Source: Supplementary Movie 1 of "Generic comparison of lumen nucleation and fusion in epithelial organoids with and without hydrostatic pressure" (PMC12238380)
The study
The authors compare how fluid-filled lumens appear and change in number in three cultured systems: MDCK cysts (dog kidney epithelial cell line), mouse pancreatic spheres and a mouse embryonic stem cell model of the epiblast. They combine live imaging, microfabricated cavities that set the starting cell number, mechanical and adhesion perturbations, and simulations.

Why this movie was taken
It belongs to the basic description of the early phase in unperturbed MDCK cells. The cells stably express E-cadherin-GFP (green, marks cell-cell junctions) and fluorescent podocalyxin (red, marks the apical side and lumens). Single panel, spinning-disk fluorescence, cells kept at 37 °C and 5% CO2. The printed clock is hh:mm:ss and runs from 00:00:00 to 09:40:00; 30 frames, so about 20 min apart if evenly spaced (the methods state acquisition every 5 min). No scale bar is visible; whether the file is one plane or a projection is not stated.

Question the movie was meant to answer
How do cell number, E-cadherin and podocalyxin change over these hours, and does a lumen appear, and if so where and when?

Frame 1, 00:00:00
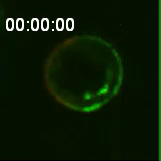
An MDCK cyst is built by kidney epithelial cells that divide, adhere through E-cadherin, and turn their apical surfaces toward a shared fluid-filled space. In MDCK cells grown in matrix, other work shows that podocalyxin first sits on the outer surface. Around the first division it is internalised and carried in Rab11-positive vesicles to the new cell-cell contact, near the midbody. There its charged, anti-adhesive ectodomain helps separate the membranes, and ion and water transport then inflate the lumen. This movie asks when, and at what cell number, that happens without perturbation.

The system now appears to be a single rounded cell, since no E-cadherin-lined contact crosses its interior. Its surface is already uneven: E-cadherin is concentrated along one side of the cortex, while weak podocalyxin lies mostly on the opposite outer margin. With no neighbour to bind, this E-cadherin is not marking a cell-cell junction. The bright E-cadherin clusters just inside the rich side are probably Golgi or endosomal pools, beside a dark region that may be largely nucleus. That dark space is not lined by podocalyxin, so nothing supports a lumen yet. A second cell outside this plane cannot be excluded.

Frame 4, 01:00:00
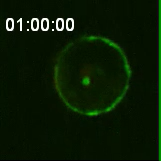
The cell stays single but loses its initial surface asymmetry: E-cadherin now runs around nearly the whole cortex in uneven patches, although no neighbour is there to engage it. Podocalyxin first tightens from a broad arc, nearly 140° of the outline, into a shorter and brighter cap on the same margin at 20 min. The cap then shrinks by 40 min and is almost gone by 1 h. Gathering followed by internalisation could explain this, as could rotation of the cap out of the plane; bleaching alone would not brighten it first.

Inside, the two E-cadherin clusters give way to one within 20 min. That body then rounds up and, mostly in the last 20 min, comes to lie near the cell centre with very faint podocalyxin beside it. This is probably an endosomal or Golgi pool gathering near the centrosome, and the podocalyxin may be early apical cargo. The central position also implies that the nucleus moved, the cell turned or the plane shifted. A dark, probably nuclear region about as large as at 40 min remains in the cell, so nuclear envelope breakdown is unlikely. With no junction and no podocalyxin-lined cavity, there is still no lumen.

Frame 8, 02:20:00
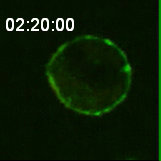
The cell remains single and without a lumen, but it reorganises its E-cadherin both inside and at the surface. The compact central pool is gone from this plane by 1 h 20 min. From 1 h 40 min faint E-cadherin and podocalyxin haze fills mostly one half of the cytoplasm, and the other half holds a large dark region that is probably the nucleus. Fragmentation of a Golgi or endosomal pool would explain the loss, as would its movement out of focus. Mitotic dispersal is unlikely, because the nuclear region stays distinct and no furrow appears.

At the cortex, one E-cadherin patch condenses into a cluster that is brightest at 2 h, then dims and points inward at 2 h 20 min. Cortical actin flow or clustering probably gathers it, since no neighbour touches the cell there. The opposite side bulges at 2 h and the cell is slightly longer along that axis, suggesting a bleb or local protrusion. Podocalyxin, close to background from 1 h to 2 h, brightens again on that side of the margin at 2 h 20 min, so either some remained at the surface or a labelled patch returned to the plane.

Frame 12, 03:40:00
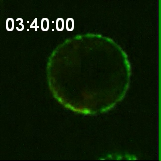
The cell is still single, but it now concentrates podocalyxin into discrete internal pools. The diffuse haze gives way to two soft foci by 3 h 20 min, both in the cytoplasm beside the dark, probably nuclear region. These are probably endosomal or Golgi compartments gathering apical cargo. At 3 h 40 min only one weaker focus remains, while podocalyxin appears in a short cortical patch nearby, alongside enriched E-cadherin. That order would fit delivery to the surface, but 20 min sampling cannot exclude uptake from it, cell rotation or a focus shift.

The inward-pointing E-cadherin cluster disperses within 20 min, so it was a transient assembly. The bulged side also relaxes into a near-circular outline, consistent with a retracted protrusion. Mitotic rounding is unlikely, since the nuclear region stays distinct and no furrow follows. Another E-cadherin-positive cell or protrusion, only a trace at the field's edge from about 2 h, becomes clear at 3 h 40 min without visible contact. With no internal junction and no podocalyxin-lined space, there is still no lumen.

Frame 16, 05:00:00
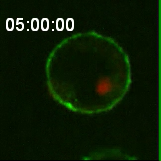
The cell now gathers podocalyxin into one prominent internal store while still single. By 4 h a compact body, far brighter than any earlier pool, sits close to where the weak focus lay at 3 h 40 min. It then persists for an hour, shifting position and changing from oval to lobed to rounder beside the dark, probably nuclear region. This is probably pericentrosomal recycling endosomes or a vacuolar apical compartment, which other work describes in MDCK cells lacking contacts. Its sudden arrival could also reflect movement into focus.

The short cortical podocalyxin patch fades by 4 h 20 min, which weakens my earlier suggestion of delivery to the surface and favours uptake, although so small a patch is unlikely to supply the whole body. E-cadherin stays around the cortex and condenses into one bright cluster, with no internal junction. Podocalyxin fills the body rather than lining a resolved cavity, and the cell does not swell, so this is stored apical cargo more likely than a lumen.

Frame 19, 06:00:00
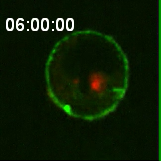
The cell keeps its podocalyxin in an internal store and moves that store toward its centre, still without a lumen. The store stretches alongside the dark, probably nuclear region until 5 h 40 min. By 6 h it lies more centrally and has a brighter core within a diffuse halo, which could reflect compaction of apical endosomes or a focus shift. A much smaller podocalyxin focus appears across the dark region at 5 h 20 min and persists near faint E-cadherin specks. It is probably a second endosomal pool; separated centrosomes could organise two such pools, but nothing here shows them.

The cell has also enlarged gradually, its profile now about a fifth larger in area than at 1 h. That would fit growth through interphase before a division, although slow flattening or a plane nearer the equator would look similar.

The long-lived cortical E-cadherin cluster strengthens, and at 6 h a short E-cadherin-rich strand projects inward from the cortex on the store's side. This could be a membrane fold, an early one-sided furrow or the edge of a contact outside this plane. It does not cross the cell, so division remains unproven. The neighbour leaves view without visible contact, and podocalyxin still fills the store rather than lining a cavity.

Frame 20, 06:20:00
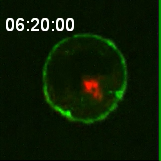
The cell remains single while its podocalyxin store brightens sharply and resolves into a lobed cluster of compartments near the centre, with a tail reaching toward the E-cadherin-rich side of the cortex. The store's total signal in this plane is more than half again as high as at 6 h, so cargo is either gathering here or coming into focus. The lobes partly surround a small podocalyxin-poor gap. This is probably a group of apical endosomes packed together, perhaps around the centrosome, although a small intracellular vacuole is possible. The gap is not a lumen by this evidence, since no cell-cell contact adjoins it. The smaller podocalyxin focus is gone from this plane; it may have merged with the store or left focus.

The inward E-cadherin strand collapses into a compact cortical cluster, leaving a faint speck near its former tip. That weakens the early-furrow reading of the previous note and favours a transient membrane fold or a structure crossing the plane. The older cortical cluster dims and E-cadherin extends along the adjoining cortex, so these assemblies keep remodelling without a visible neighbour.

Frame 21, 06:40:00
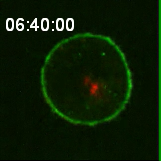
The single cell smooths its cortex, breaks up its apical store and blurs its nuclear region, a combination that fits mitotic entry better than anything earlier. Both E-cadherin clusters disappear within 20 min, leaving a thin, nearly even rim, while small E-cadherin specks lie scattered in the cytoplasm. The dark, probably nuclear region, distinct at 6 h 20 min, fades toward the rest of the cytoplasm, as nuclear envelope breakdown would cause. The cell's profile also becomes rounder and about a tenth larger in area, roughly a sixth in volume if it is spherical. In other cells, mitotic entry raises volume by 10–30% (PMC7423972), and the actomyosin cortex typically becomes more uniform. A plane nearer the cell's equator could contribute to the larger profile and smoother rim.

Podocalyxin falls to well under half its previous signal and separates into a small lobed body and a fainter fragment, still near the centre. Endosomes dispersing as the cell enters mitosis would do this, as would the store drifting out of focus. The podocalyxin-poor gap is no longer resolved, which weakens the vacuole reading. Without a DNA marker or furrow, mitosis is still inferred, and there is no junction or lumen.

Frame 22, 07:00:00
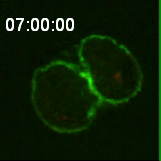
The cell has divided, and its daughters already share the first E-cadherin contact of this cyst. Each daughter's profile is smaller than the mother's, as expected from division rather than a neighbour arriving. Anaphase and furrowing fell between frames, so mitotic entry at 6 h 40 min, until now a guess, is strongly supported; whether abscission is complete cannot be told.

E-cadherin is brightest along the contact and weaker over much of the free cortex. Two apposed membranes would roughly double the signal, while binding between daughters probably retains more. The contact is still short, with deep clefts at both ends, and the uneven outer cortex suggests membrane remodelling as the daughters relax after cytokinesis.

The podocalyxin store is now only a small, weak focus in each daughter, both away from the contact. This suggests that dispersed apical endosomes were partitioned, perhaps near the spindle poles, with the rest too diffuse or out of plane. No podocalyxin is evident at the contact, so the two-cell stage begins without a lumen.

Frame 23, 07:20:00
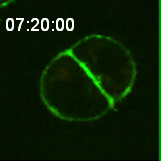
The daughters zip themselves into a compact doublet: within 20 min their E-cadherin contact roughly doubles in length, closes both clefts and becomes nearly straight. As E-cadherin pairs across the contact, local actomyosin tension typically falls while tension at the contact edges pulls it wider. Post-mitotic relaxation and spreading probably help. The straight interface suggests similar pressures in the two daughters, and their free surfaces have smoothed.

Both daughters also regain a large dark region in the cytoplasm, which was absent or only small at 7 h. It probably marks nuclei that have re-formed and excluded the labelled membranes, so mitotic exit and contact growth run together.

E-cadherin remains strongest along the middle of the contact, perhaps the oldest segment, and is also enriched at both ends, where membranes converge and tension may concentrate. A small E-cadherin-positive bud projects into one daughter, which could be an endocytic structure, a membrane fold or a midbody-associated remnant.

The discrete podocalyxin foci have given way to faint haze in both daughters. In one, part of it lies near that bud, possibly apical cargo approaching the contact, but it is barely above background. No podocalyxin-lined gap interrupts the contact, so adhesion is established before any visible lumen.

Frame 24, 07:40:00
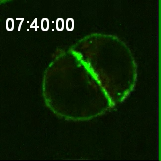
The daughters have stopped lengthening their contact and now strengthen it. Its length barely changes, but E-cadherin becomes brighter and thicker along the half that was thinner at 7 h 20 min, leaving the other half narrower. Trapping of E-cadherin as it pairs across the contact probably drives this, with delivery from internal pools; a tilted or folded contact would also look thicker. The strong enrichment at one contact edge fades as the adjoining segment brightens, suggesting redistribution inward. At the other edge, one daughter's cortex shows an E-cadherin-poor gap, perhaps local clearance or membrane leaving the plane.

The contact roughens, with small buds on both sides and separate specks in one daughter, consistent with membrane folding or E-cadherin trafficking. The earlier bud is no longer distinct, so it was probably transient.

In that same daughter, faint podocalyxin haze lies mostly between the contact and the dark, probably nuclear region. This modestly supports apical cargo gathering on the contact side, but no podocalyxin-lined gap has opened. A faint podocalyxin-containing patch outside the other daughter may be a bleb or residual surface pool.

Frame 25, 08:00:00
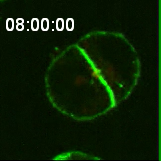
The daughters now place podocalyxin at their shared contact, the first visible sign of an apical site, about an hour after division was first seen. A small podocalyxin focus sits near the contact's midpoint, mostly on one daughter's side, where E-cadherin is locally dimmer and bulges slightly toward the other daughter. The position fits an apical membrane initiation site, which in other MDCK work forms around the midbody, but no midbody marker is present. The focus could still be vesicles docked beside the membrane rather than inserted cargo.

Each daughter also gathers podocalyxin into a soft pool flanking this site, probably Rab11-type endosomes, suggesting that both supply it. No dark, podocalyxin-lined gap separates the membranes, so this is a lumen-initiation site rather than an open lumen.

The contact has become thin and even along most of its length and bends at one end. The one-sided thickening at 7 h 40 min was therefore probably transient folding or tilt, not lasting reinforcement.

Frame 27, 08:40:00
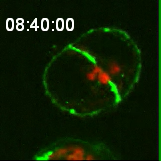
The daughters turn the initiation site into a distinct apical domain by loading it with podocalyxin while E-cadherin clears from the same stretch of contact. At 8 h 20 min podocalyxin brightens sharply across a short segment that still holds some E-cadherin. By 8 h 40 min E-cadherin is almost absent from about a quarter of the contact, near its middle, and a podocalyxin body with a rounded main lobe spans that gap from end to end. Cargo arriving before full clearance fits vesicle delivery followed by junctional remodelling, with podocalyxin's anti-adhesive ectodomain probably helping the membranes separate. Whether the cargo is inserted or still packed in docked vesicles cannot be told.

Both daughters hold bright podocalyxin pools nearby. One pool nearly joins the site; the other, opposite, dims after 8 h 20 min, through delivery or focus drift.

The contact now bows into one daughter by about a tenth of its length, perhaps from unequal pressure or cortical tension. Podocalyxin fills the body without a resolved dark centre, so this is a nascent lumen at most: any fluid space remains unproven. The neighbour at the field's edge now shows a large podocalyxin mass, so it too holds apical material, but too little of it is in view to place it.

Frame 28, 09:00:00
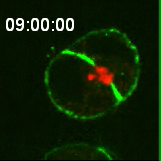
The daughters keep enlarging their shared apical domain, more by adding podocalyxin than by clearing contact. The site's podocalyxin signal rises by more than half in 20 min, while the E-cadherin-poor gap widens by about a fifth; the brighter, lobed body still spans it from end to end, as it did at 8 h 40 min. Cargo delivery therefore appears to outpace junctional clearance in this plane, although refocusing could add to the brightening.

The daughter on the outer side of the bowed contact loses its separate podocalyxin pool just as the body extends toward it, which fits fusion of apical endosomes with the site. That pool held much less signal than the site gained, so other cargo must have arrived or come into focus. The other daughter keeps a compact, brighter store beside the site, so delivery is probably incomplete.

The dark, probably nuclear region of that daughter lies on the side away from the site, with haze filling the cytoplasm between, as expected if it is building an apical-basal axis.

E-cadherin remains strong in both flanking segments, and one straightens, so adhesion still borders the apical domain. The lobes have only a dim seam between them, without a clear dark centre. They could be docked vesicles or folded apical membrane, so an open, fluid-filled lumen is still unproven.

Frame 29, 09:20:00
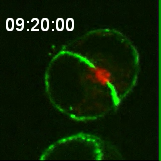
The daughters show a smaller, more compact apical site instead of continuing to expand it. Podocalyxin's lobes merge into one dimmer body on the contact line, with about 40% less signal, and the E-cadherin-poor gap shortens by roughly a quarter as the flanking junctions close in. Re-adhesion at the gap's edges and retrieval of cargo could explain this. A plane that now cuts a narrower part of the site is at least as likely, because the neighbour's profile changes markedly in the same interval. The growth noted at 9 h was therefore not steady in this plane.

The remaining compact podocalyxin store loses its definition, leaving haze beside the site. Fusion with the apical membrane is possible, but the site does not brighten to match, so dispersal, retrieval or loss of focus remain equally plausible.

The contact stays bowed into the same daughter, by about an eighth of its length, and turns in one direction along its whole course with the apical site in the middle of the arc. Higher pressure or stiffness in the bulging sister, unequal cortical tension or cell rotation could hold it there. E-cadherin stays strong on both sides. Podocalyxin still shows no dark centre, so a fluid-filled lumen remains unproven.

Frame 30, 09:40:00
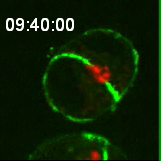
The daughters show a brighter and less compact apical site, with a first hint of a space inside it. Podocalyxin rises by about a third and now borders a small, dim pocket beside the contact line, on the outer daughter's side. This may be the first fluid space, but the pocket is close to the resolution limit. The single cell's store showed a similar podocalyxin-poor gap at 6 h 20 min with no contact beside it, so a cluster of vesicles not yet fused with the site, or a fold of apical membrane, would look the same. The E-cadherin-poor gap lengthens again only slightly, staying at about a quarter of the contact, so its changes since 9 h look like fluctuation or focus shift around a stable domain.

E-cadherin contact extends at one edge as the outer daughter wraps farther around its sister, deepening the bow to nearly a fifth of the contact's span; spreading or unequal pressure and cortical tension probably drives this. E-cadherin becomes patchier on the free cortex.

The neighbouring structure again shows podocalyxin, as it did at 8 h 40 min, now beside a strong E-cadherin line within a fainter outline, so it probably contains at least two cells. The followed cyst ends with two visible cells and one apical site; an inflated lumen remains unproven.

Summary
MDCK cells build a cyst by dividing, adhering to their sisters and directing apical membrane to the shared contact. The single cell began with uneven cortical E-cadherin and podocalyxin on its outer margin, which tightened into a cap by 0:20 and faded by 1:00. Podocalyxin then gathered into small internal pools (3:20) and one prominent store (from 4:00), probably apical endosomes, while the cell's profile slowly grew. At 6:40 the store broke up, the cortex smoothed and the nuclear region blurred. Two daughters shared an E-cadherin contact by 7:00. The contact roughly doubled in length by 7:20 as nuclei apparently re-formed, and a podocalyxin focus appeared near its midpoint at 8:00. By 8:40 podocalyxin spanned about a quarter of the contact, where E-cadherin had largely cleared. In other MDCK work, podocalyxin passes through Rab11-positive recycling compartments to the first contact, and its charged ectodomain probably helps open the lumen (PMC4822036); none of this machinery was labelled here. The apical site fluctuated, then bordered a small dim pocket at 9:40, between strong flanking junctions.

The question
The movie answers this partly. Cell number rises from one to two between 6:40 and 7:00. E-cadherin, first cortical and patchy, concentrates at the daughters' contact (7:00–8:00), then clears from its middle (8:40–9:40). Podocalyxin moves from weak surface signal to an internal store (4:00–6:20), becomes weak after division, and accumulates at the contact from 8:00. A lumen-initiation site therefore forms at the two-cell stage, near mid-contact, about an hour after division is first seen, at the early end of the 1–10 h after anaphase reported for MDCK cysts (PMC4822036). Whether it opens is unresolved: the pocket at 9:40 could be lumen, vesicle or fold. The movie shows one followed cyst, with out-of-plane cells not excluded, and ends before inflation.

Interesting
1. The single cell stored podocalyxin about three hours before division, whereas other MDCK work saw it at the surface and on vesicles in metaphase and internalised in telophase (PMC4822036). In the study's companion movie, two separate cells that meet also hold such stores, and a similar podocalyxin site with E-cadherin clearance forms at their contact without a visible division. Storage and contact may therefore suffice, with the midbody helping rather than being required. I am fairly confident of the store, but not of its fate. Photoconverting stored podocalyxin before mitosis, with Rab11, centrosome and midbody markers, would trace it.

2. Podocalyxin reached the contact before most of the E-cadherin cleared there, but E-cadherin was already locally dimmer at 8:00, when podocalyxin was first seen. Apical delivery may drive junction removal, or the two may start together; 20 min steps cannot separate them. Faster volumetric imaging with acute Rab11 inhibition or podocalyxin depletion would test it.

3. The contact went from nearly straight at 7:20 to a one-sided bow from 8:40, deepening to nearly a fifth of its span by 9:40, with the apical site within the arc. Unequal pressure or tension, or daughter rotation, could produce this, perhaps mechanically coupled to apical growth. I am confident of the curvature, but the mechanism is a guess. Three-dimensional tracking with myosin imaging, laser cuts and local myosin inhibition would separate these.

